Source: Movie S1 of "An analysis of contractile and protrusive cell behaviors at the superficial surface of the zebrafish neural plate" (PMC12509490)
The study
The authors use live confocal imaging and serial block face electron microscopy in zebrafish embryos to study how cells at the surface of the neural plate behave while the plate becomes the neural keel in the prospective hindbrain.

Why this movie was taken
It follows a cohort of neighbouring cells in a wild-type Cdh2-GFP transgenic embryo, seen face-on from the dorsal side. The grey signal is Cdh2-GFP, a fluorescent form of a cell-cell adhesion protein, which shows cell outlines. Coloured dots (cyan, yellow, magenta, green) were added by the authors on the centroids of tracked cells, in four rows; white rings at the beginning mark a subset of the tracked cells chosen by the authors. The arrowhead marks the neural plate midline. Anterior is up; medial is to the right for the tracked cells. Single panel, 11 to 11.5 hours post-fertilization, one frame every 30 s. Scale bar 20 µm.

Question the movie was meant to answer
How do the positions, arrangement and number of the tracked surface cells, and the dimensions of the cohort, change over this period, if at all?

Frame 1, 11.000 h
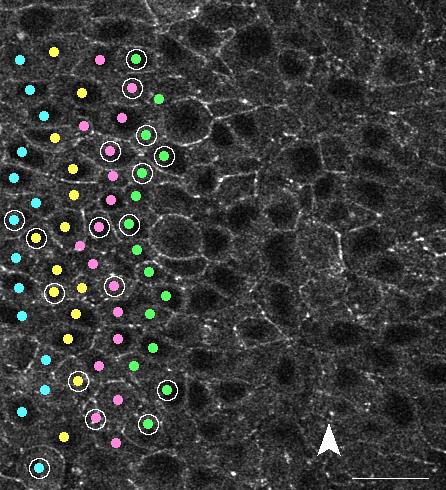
This is the dorsal surface of the prospective hindbrain neural plate, a sheet of neural progenitors about to fold into the solid neural keel. The cells adhere through N-cadherin (Cdh2), so Cdh2-GFP outlines their membranes, while nuclei appear as dark, signal-poor ovals. In zebrafish, other work shows that plate cells converge on the midline and internalize as the keel forms, with weaker epithelial polarity than in amniotes. Convergence could narrow the plate by neighbour exchange, which lengthens it along the anterior-posterior axis, by shrinkage of cell surfaces, or by cells leaving the surface. Tracking one cohort can separate these: intercalation should keep cell number but change neighbours, whereas internalization should remove cells from view.

At 11 h the cohort, about 60 cells in four staggered rows, lies lateral to the midline as a band roughly 40 µm wide and just over 100 µm long, its medial row still some 45 µm from the midline. Many cells are polygonal or mediolaterally elongated and closely packed. A large round cell just medial to the cohort, with no clear nuclear void, is probably in mitosis, so division may also alter cell number. The ringed cells do not yet share an obvious distinguishing shape; their fate remains to be seen.

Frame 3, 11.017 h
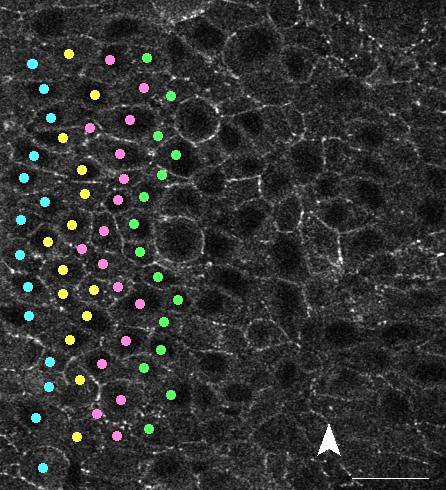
The neural plate is converging: the tracked progenitors are already moving toward the midline, most by about 1 to 3 µm in this minute. The lateral and medial rows advance by similar amounts, so the cohort travels largely as a coherent sheet with little change in width or length. Cells beside the midline barely move, which argues against simple stage drift and suggests that the tissue between cohort and midline is being compressed, though one minute is too short to give a reliable speed. Movement tends to be larger anteriorly than posteriorly.

All 60 tracked cells remain at the surface, including those ringed earlier, so there is no internalization or division within the cohort yet. One cell in the second row from the medial edge shifts further than its neighbours, perhaps an early intercalation or an outline change that displaces its centroid. The large cell medial to the cohort is now rounder but undivided, consistent with the earlier suggestion of mitosis.

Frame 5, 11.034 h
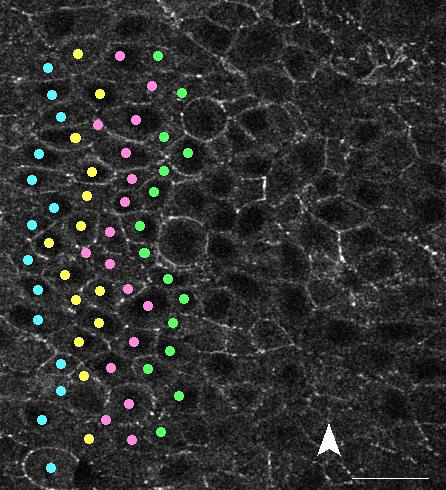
The neural plate continues to converge: the tracked progenitors advance toward the midline by about 2 µm on average, and the four rows move by similar amounts. The anterior lead noted earlier does not persist. Both ends of the cohort advance well, while the middle lags beside the large round, probably mitotic cell, which itself shifts only about 1 µm; it may locally obstruct the flow, or simply be carried by slower tissue. Junctions near the midline again move least, supporting compression of the intervening tissue.

All 60 tracked cells remain visible, so internalization has not yet reduced the cohort. Its width and length barely change, but spacing within it does: two cells in the second row from the lateral edge draw together by about 2 µm while another nearby pair separates, which could be early rearrangement or surface-shape change. Toward the posterior end, one cell's centroid shifts anteriorly, off the centre of a rounded profile; whether that reflects reshaping, division or tracking is unclear. The round cell remains undivided.

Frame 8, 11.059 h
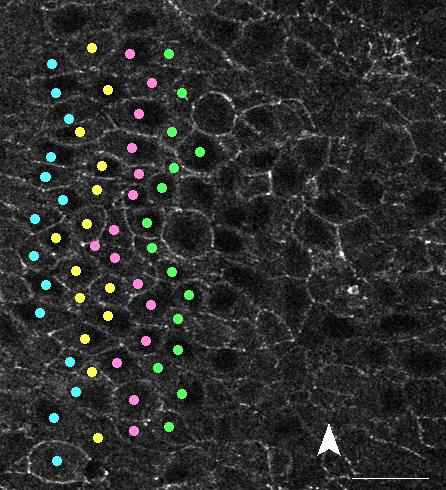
Surface cells have begun to leave the cohort: tracking falls from 60 to 58 as two second-row progenitors from the medial edge disappear between 11.034 and 11.042 h. One lay among closely packed anterior cells, the other near the posterior end. Both had already been reduced to tiny profiles scarcely larger than their markers and edged by Cdh2-rich junctions, so probably each constricted its dorsal surface and sank below its neighbours, although sinking cannot be seen face-on. The adhesive sheet stays continuous: at the anterior site only a small junctional wedge remains, with no lasting gap. Next to it, two lateral neighbours draw about 2 µm closer, perhaps helping to close the vacated surface.

Convergence continues, with all rows advancing roughly 1.5 to 2 µm toward the midline. Overall width and length barely change, so losing two cells has not yet visibly narrowed the cohort. The rounded, probably mitotic cells medial to the cohort remain undivided; the anterior one moves with the converging tissue, so rounding alone need not hold a cell back.

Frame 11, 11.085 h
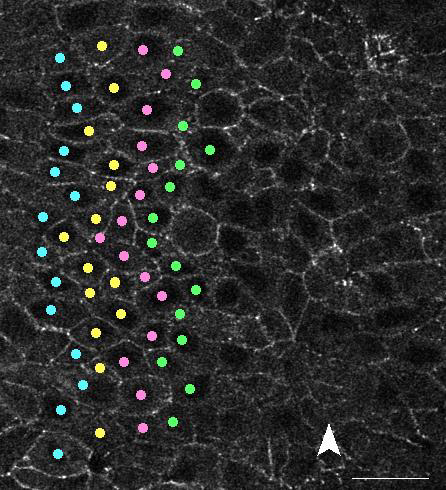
The cohort keeps converging, but its medial row now lags. The three lateral rows advance about 2.2 to 2.4 µm toward the midline and the medial row about 1.7 µm, so the band narrows by roughly half a micron. Medial-row cells beside and posterior to the large round cell lag most; one next to it gains almost nothing, which fits local resistance. The cohort also shifts slightly anteriorly without clearly lengthening.

All 58 cells remain, so this small narrowing reflects tighter mediolateral packing rather than further internalization. Just lateral to the round cell, one progenitor remodels its junctions, its blunt anterior end tapering to a point as two cells ahead of it draw about 2 µm closer. This may be early neighbour exchange or surface constriction, but no exchange is yet complete. The closest lateral pair near the anterior loss separates again, weakening my idea of lasting gap closure. The large round cell remains undivided; the anterior one is becoming more angular with a dark interior, making mitosis less certain there.

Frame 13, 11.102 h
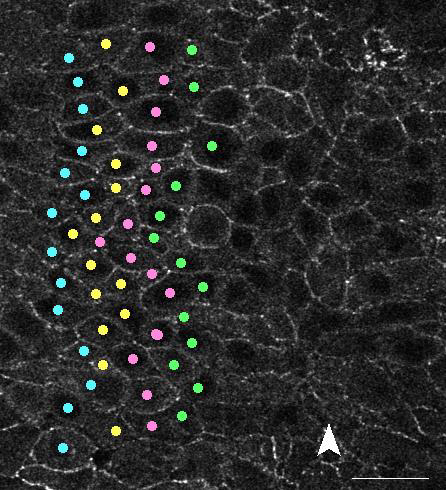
The neural plate is now losing surface cells from the medial edge of the cohort, as tracking falls from 58 to 56. Two small-surfaced progenitors on the lateral side of one large medial-row cell disappear in turn, the more anterior first and the other about 30 s later. The sheet leaves no hole, and the large cell and the second-row cells lateral to it draw about 2 µm closer. Cdh2-rich puncta persist where their borders meet, so probably the lost cells constricted and internalized while neighbours closed over them.

Convergence continues: the lateral row gains about 2.3 µm and the other rows about 1.6 µm, narrowing the cohort by roughly half a micron without lengthening it, which points to surface loss and tighter packing more than to intercalation. The previously tapered cell becomes shorter anteroposteriorly, favouring surface constriction, though it remains visible. The large round cell, still undivided, advances about 3.5 µm, faster than the cohort, weakening my obstruction idea.

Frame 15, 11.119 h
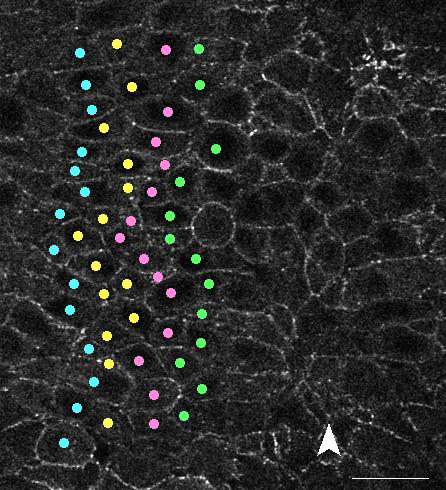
Surface loss continues: the cohort falls from 56 to 55 as an anterior progenitor in the second row from the medial edge disappears between 11.110 and 11.119 h. Its neighbours ahead and behind draw about 1 µm closer and no gap opens. Internalization with local closure is again the likely explanation, although the final constriction is not resolved.

Convergence no longer lags medially. The two medial rows gain about 2.2 µm and the two lateral rows about 1.7 µm, reversing the recent half-micron narrowing; that narrowing may therefore be only short-term fluctuation. The posterior end barely advances, so the sheet moves unevenly.

Midway along the cohort, one second-row progenitor that had been wedged among more lateral cells moves about 5 µm medially over both steps, separating from its lateral neighbour and closing on an anterior-medial one. This is the clearest sign yet of rearrangement, though reshaping could contribute. The round cell remains undivided, advancing about 1.5 µm, while two medial-row cells beside it gain 3 to 4 µm.

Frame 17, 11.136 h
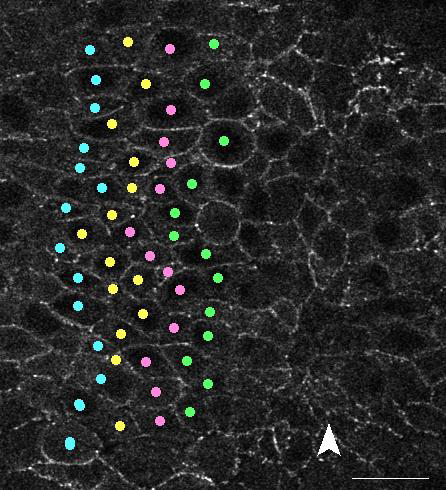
Surface loss continues midway along the cohort, which falls from 55 to 54 cells as a second-row progenitor from the medial edge disappears within the first 30 s. A Cdh2-rich punctum now marks its former site and persists, as expected if its junctions constricted to a point before it sank; sinking itself is not visible from this view. No hole opens, and the cells lateral and medial to the site draw about 1 µm closer. The posterior neighbour that I read as rearranging had been approaching this spot and keeps advancing medially and anteriorly, so its movement now looks more like closure around a shrinking cell than independent intercalation.

The cohort still converges by about 2 µm, with little consistent change in width or length. One lateral-row progenitor advances about 4 µm and closes on its medial neighbour. The large round cell remains undivided, while an anterior medial-row cell becomes rounder; its nuclear void persists, so it may be approaching mitosis.

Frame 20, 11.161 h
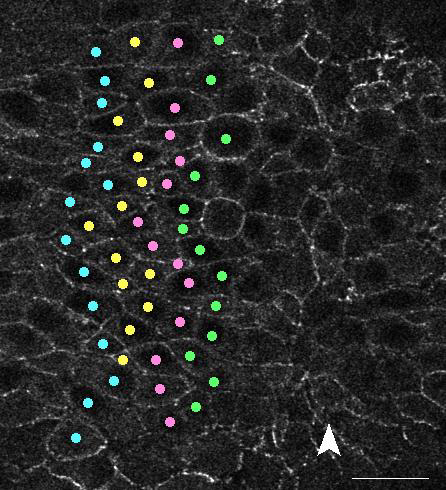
Cell loss now reaches a more lateral part of the sheet. The cohort falls from 54 to 53 as the posterior-most progenitor of the second row from the lateral edge disappears between 11.144 and 11.153 h; the earlier losses I noted were nearer the midline. Internalization remains likely and no hole opens, but its tracked neighbours do not draw together, so untracked cells may cover the site, or tracking may simply have failed.

Convergence slows medially: the three lateral rows gain about 2 µm and the medial row only about 1 µm, narrowing the band by roughly 1 µm. Midway along, cells also shift about 2 µm anteriorly, without lengthening the cohort. Two medial-row cells advance over 2 µm and close on the undivided round cell, which gains about 1.5 µm. A small progenitor lateral to them appears to be reducing its surface and may leave next. The rounded anterior cell widens and keeps its nuclear void, weakening my suggestion of approaching mitosis.

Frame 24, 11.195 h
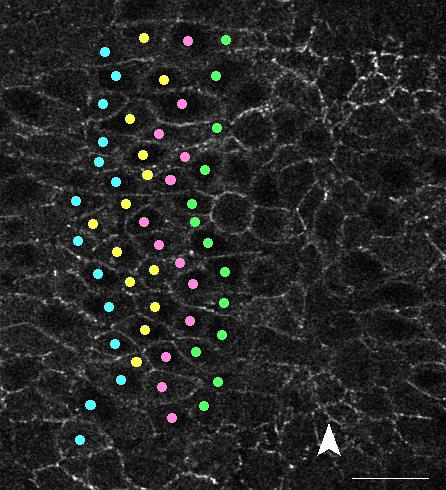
A rounded anterior medial-row cell pinches across the middle, most likely by dividing mediolaterally. At 11.161 h it is about 16 µm wide and 12 µm long anteroposteriorly; over the next minute it flattens and elongates, and then its anterior and posterior borders fold inward until they almost meet at 11.195 h, as in a cleavage furrow. A smaller round profile about 10 µm across now sits medial to the pinch, as expected of a sister. The tracked centroid ends about 2.5 µm lateral and 3 µm anterior of its start, against the medial flow, and the adjoining second-row cell also moves laterally by almost 3 µm, perhaps pushed. Chromosomes are unlabelled and the interior had stayed dark, unlike the evenly grey large round cell, so constriction of part of one cell's surface is not excluded; still, I was probably too quick to discount mitosis there.

Surface loss pauses at 53 tracked cells; the small progenitor I thought might leave remains. Convergence is uneven: the two lateral rows gain about 2 µm but the medial rows only 1.2 to 1.6 µm, narrowing the cohort by roughly 0.7 µm. One medial-row cell beside the large round cell slips almost 3 µm laterally near 11.186 h. The round cell itself advances about 2 µm, still undivided.

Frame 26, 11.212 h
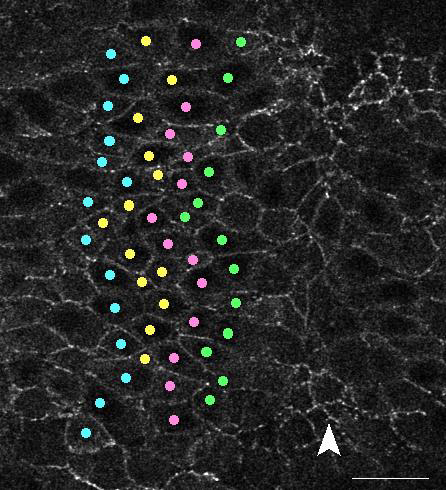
Medial-row surfaces beside the undivided round cell shift back and forth rather than advancing steadily, probably as they contract and relax. Just lateral to the round cell, one progenitor's centroid jumps almost 3 µm laterally and slightly anteriorly in the first 30 s, against the flow, then stays there, as if it withdrew the medial part of its dorsal surface. The second-row cell lateral to it closes by over 4 µm. Its posterior neighbour advances about 3.5 µm medially, but this largely recovers the ground that neighbour had just lost, so a lateral jump need not lead to exit. The withdrawn cell may be starting to constrict, but a tracking shift is also possible, and it is still visible.

All 53 tracked cells remain, and every row advances about 2 µm, so width hardly changes. Both the lateral and medial rows shorten by about 2 µm as their ends draw inward; this is a small change, but opposite to what convergent intercalation alone would give.

The round cell becomes shorter anteroposteriorly but shows no furrow. Farther anterior, the folded borders have met: a Cdh2-lined border now separates the probable daughter from its tracked sister, which resumes medial movement, strengthening the case for division.

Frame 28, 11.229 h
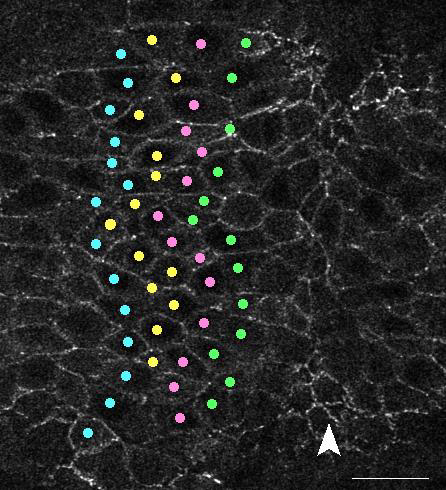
No surface cell leaves this minute, but an anterior medial-row progenitor may be nearing its exit. It is the tracked member of the probable sister pair. Its centroid now sits almost on a meeting point of junctions beside a bright Cdh2 punctum, with little visible surface around it. Two second-row neighbours on its lateral side surge about 4 µm toward the midline, mostly in the second 30 s, and each closes on it by 1.5 to 2 µm. Constriction of the progenitor, with neighbours moving into the space, would explain this, although active intercalation by those two cells would look similar so far.

All 53 cells remain. The lateral rows gain about 1.6 µm and the medial rows about 2 µm, so the cohort keeps converging with almost no change in width or length. The medial-row cell beside the undivided round cell resumes medial movement and separates slightly from its neighbour, weakening my expectation that it was about to leave.

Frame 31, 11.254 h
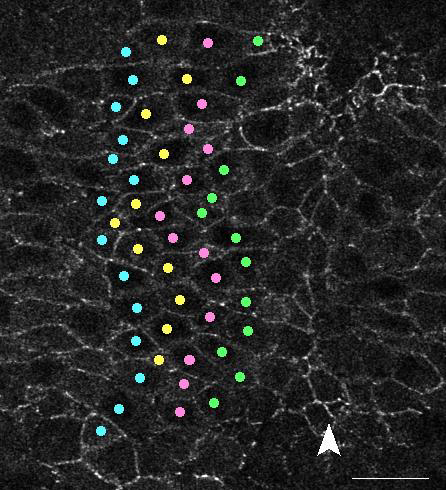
Surface loss resumes with a burst: the cohort falls from 53 to 50. The anterior medial-row progenitor on the junctional meeting point and an anterior cell in the second row from the lateral edge disappear within the first 30 s. Another cell of that second row, just posterior to mid-cohort, disappears by 11.246 h. The first loss supports my constriction reading: its two surging neighbours now slow to about 1 to 1.5 µm over the 90 s, more like closure than sustained intercalation. The probable sister remains at the surface.

Neighbours also close the other two sites, mainly along the mediolateral axis. Flanking cells draw about 1.5 µm together at the anterior site and almost 4 µm at the posterior one, where a lateral-row cell moves medially and a second-row cell moves slightly back laterally. No holes open, though sinking itself is not visible.

The outer rows gain about 2 µm and the inner two just over 1 µm, leaving cohort width and length almost unchanged. The large round cell's outline becomes less distinct, without a visible furrow.

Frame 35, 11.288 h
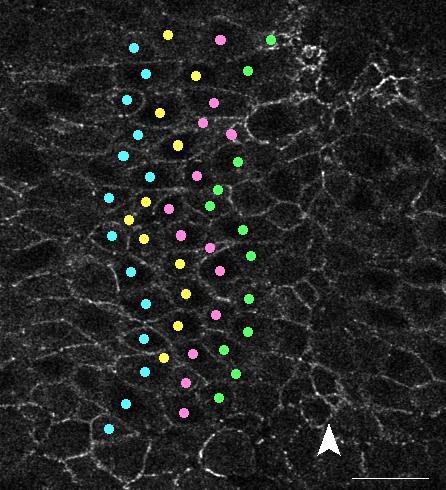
No surface cell leaves over these two minutes: all 50 tracked progenitors remain after the burst of losses, so internalization looks episodic. Convergence continues unevenly. The three lateral rows gain about 2.5 µm toward the midline but the medial row only about 1.5 µm, narrowing the cohort by roughly 1 µm. The lag lies mainly toward the posterior end, where one medial-row cell even slips back laterally. The sheet also drifts about 1 µm anteriorly without consistent lengthening.

One anterior second-row progenitor advances about 6 µm medially, mostly in the last 30 s, reaching a small wedge of membrane against the probable sister cell. It may be intercalating into the recently vacated surface, weakening my closure-only reading, or its surface may be constricting toward that corner before exit.

Farther laterally, two second-row cells crowd almost 3 µm closer, probably by surface shrinkage. Just posterior to the cohort, an untracked cell acquires a sharp round outline, perhaps entering mitosis, although a focal shift could contribute.

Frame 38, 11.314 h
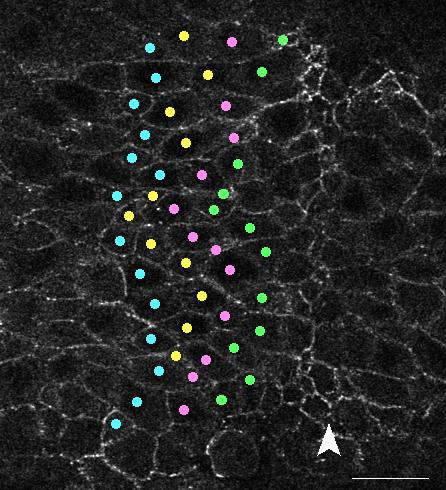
Surface loss resumes in the anterior part of the cohort, which falls from 50 to 49 as one of two adjacent progenitors in the second row from the medial edge disappears within the first 30 s. The more lateral was probably lost, leaving the cell that had surged to step back about 2 µm before readvancing. Alternatively, the surging cell constricted in its corner and its neighbour moved in; either favours internalization with closure. No hole opens, and the next cell laterally closes by about 1.5 µm, while the medial-row cell just posterior gains almost nothing.

All rows otherwise advance about 2 to 2.5 µm, so convergence continues without clear narrowing or lengthening.

The crowded second-row cells midway along the lateral side separate by up to 3 µm, so I was too quick to read shrinkage there. Toward the posterior end, two second-row progenitors draw about 2 µm closer over successive steps, perhaps as one constricts or they rearrange. The round cell posterior to the cohort remains undivided.

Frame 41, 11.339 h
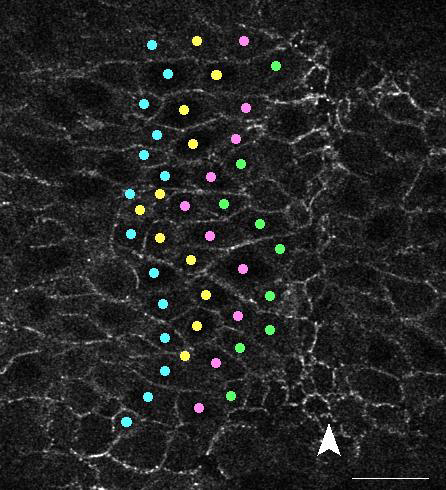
Surface loss accelerates into the largest burst so far: the cohort falls from 49 to 44, all from its two medial rows. A small medial-row progenitor midway along disappears first, three cells follow in the next 30 s, and the anterior-most medial-row cell, small-surfaced amid Cdh2-rich junctions, goes last. Clustering in time and toward the midline fits internalization as cells near the keel, although sinking is not visible and some tracks may simply have been lost.

At the mid-cohort second-row loss, flanking progenitors surge about 3.5 and 4.5 µm medially, and a continuous Cdh2 border now crosses the site, as expected if neighbours sealed a new contact. Of the crowded posterior pair, the posterolateral cell has gone, favouring constriction over rearrangement.

Rows advance about 2 to 3 µm toward the midline without clear narrowing. The medial row's anterior-posterior extent shortens because its anterior end cell left, while the lateral row keeps its length. About a quarter of the original cohort has now left the surface.

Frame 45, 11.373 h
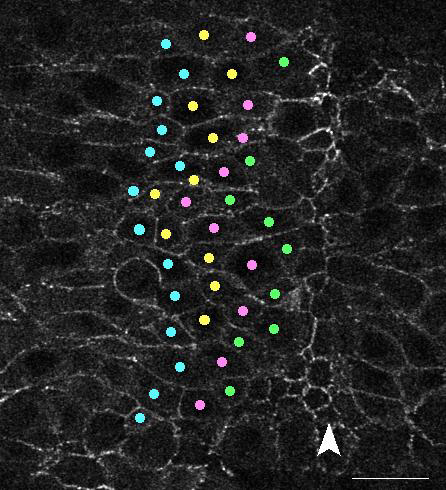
Surface loss slows after the burst: the cohort falls from 44 to 43 as the posterior-most progenitor of the second row from the lateral edge disappears between 11.347 and 11.356 h. Just before, it sits almost on a meeting point of junctions, and a Cdh2-rich vertex is left there. Its lateral and medial neighbours draw about 2 µm closer and no hole opens, again favouring internalization with mediolateral closure.

Two other cells of that row, just anterior to mid-cohort, crowd to about 5 µm apart by 11.364 h, and one may follow. In the last 30 s one of their two markers lies about 9 µm farther medially, on the Cdh2-lined border between larger cells. That is farther than any other tracked cell moves in 30 s, so a misplaced marker is likelier than crawling or sudden surface withdrawal. The remaining marker lies closer to the more medial cell's last position, so probably the more lateral one has lost its surface.

The two lateral rows gain about 3 µm but the medial rows only about 1.3 µm, narrowing the cohort by roughly 1.5 µm without lengthening it, more as expected from surface loss and crowding than from convergent intercalation. Just lateral to the cohort, an untracked cell rounds up sharply, probably entering mitosis.

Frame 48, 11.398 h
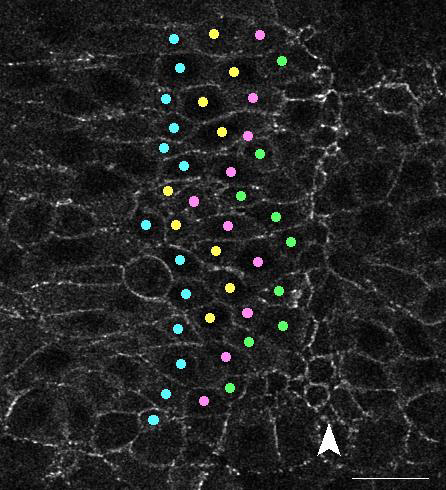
Surface loss continues midway along the cohort, which falls from 43 to 41, so nearly a third of the original 60 has left the surface. The displaced second-row marker disappears within the first 30 s, leaving one cell of the crowded pair; probably the more lateral one has internalized, though which was lost is not certain. The survivor moves about 3 µm medially and closes by 2 µm on its anterior lateral-row neighbour. In the next 30 s the adjoining lateral-row progenitor is lost too, and a bright Cdh2 punctum marks its site, as expected if it constricted. Its tracked neighbours do not converge, so untracked lateral cells probably cover that site; no hole opens at either.

The two lateral rows gain about 2 to 2.5 µm toward the midline and the two medial rows 1.5 to 2 µm, narrowing the cohort slightly without consistent lengthening. This again favours internalization and crowding. A medial-row cell near the losses now has a small, lens-shaped outline and may be constricting.

The round cell lateral to the cohort is carried about 2.5 µm medially, still undivided, so probable mitosis does not stop convergence.

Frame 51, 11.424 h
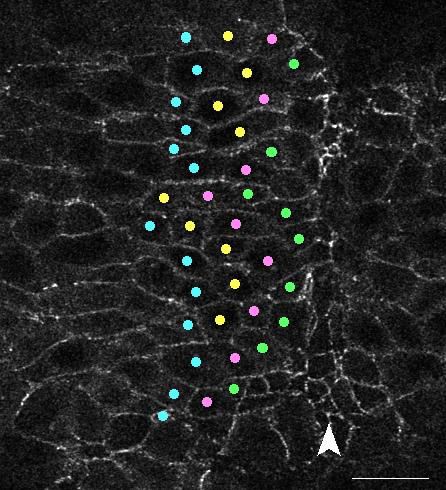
Another surface cell leaves as the plate converges, taking the cohort from 41 to 40. The anterior second-row progenitor just lateral to a medial-row cell disappears within the first 30 s. The large cell lateral to it then advances almost 5 µm, mostly in the last 30 s, and closes on that medial-row cell by about 1.5 µm without a hole, again consistent with internalization and closure.

At the posterior end, the last lateral-row progenitor shrinks from a small ring to little more than its marker, flanked by bright Cdh2. This is the most direct view yet of surface constriction, probably preceding exit.

I was too quick to credit untracked cells with covering the recent lateral-row loss: a second-row neighbour now shifts posterolaterally, closing by 2.5 µm on the lateral-row cell beyond. The lens-shaped cell remains.

Rows gain about 2.3 to 2.7 µm, more anteriorly than posteriorly, with little change in width or length. The rounded cell lateral to the cohort becomes angular; division is possible, but no furrow is resolved.

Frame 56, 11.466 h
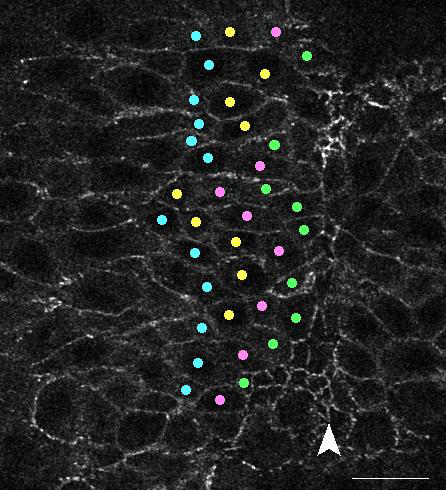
Constriction ends in exit: the tiny posterior-most lateral-row progenitor persists as little more than a Cdh2-rich spot for about 90 s, then disappears by 11.458 h, supporting the surface-constriction reading. Before it, an anterior progenitor in the second row from the medial edge is lost between 11.441 and 11.449 h. Its centroid had slid about 4 µm medially onto a bright junction in the preceding minute, as if withdrawing its lateral surface toward one corner. No hole opens at either site.

The cohort falls from 40 to 38, so more than a third of the original 60 has left. The lateral row gains about 3 µm and the others about 2.5 µm over 150 s, slower than recently, narrowing the cohort slightly. It remains just under 100 µm long, not longer than at the start, which favours internalization over convergent extension by intercalation.

The lens-shaped medial-row cell advances nearly 5 µm, mostly early, then stalls; it may be constricting medially, but remains at the surface.

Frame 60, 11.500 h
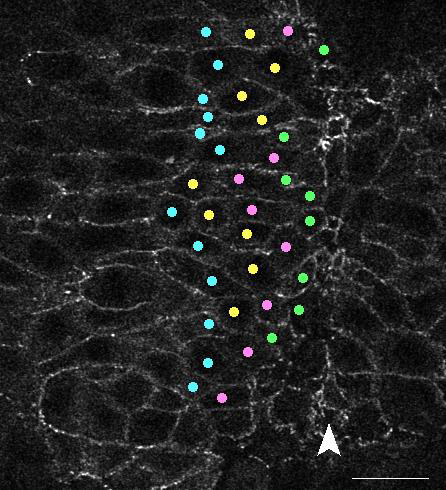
The neural plate keeps converging as another surface cell leaves: the cohort falls from 38 to 37 when the posterior-most medial-row progenitor disappears in the last 30 s. It had been a small profile beside a cluster of other small, Cdh2-rich surfaces, and a little loop of Cdh2 remains at its site, suggesting constriction and internalization. Its neighbours barely draw together, and tracking loss remains possible. That cluster also loses its crisp outlines, through constriction or a focal change.

Convergence is strongest anteriorly, often 3 to 5 µm, and only about 1 µm at the posterior end. One mediolateral file of three cells, just anterior to mid-cohort, advances 4 to 5 µm together. The lens-shaped cell resumes moving medially, so its stall did not foretell immediate exit.

Over half an hour, 23 of 60 tracked cells have left. The medial row now averages about 8 µm from the midline, down from about 47 µm, while the cohort, about 95 µm long, has not elongated. Progressive surface loss during convergence, probably by internalization, explains this better than intercalation-driven extension, although some local rearrangement remains possible.

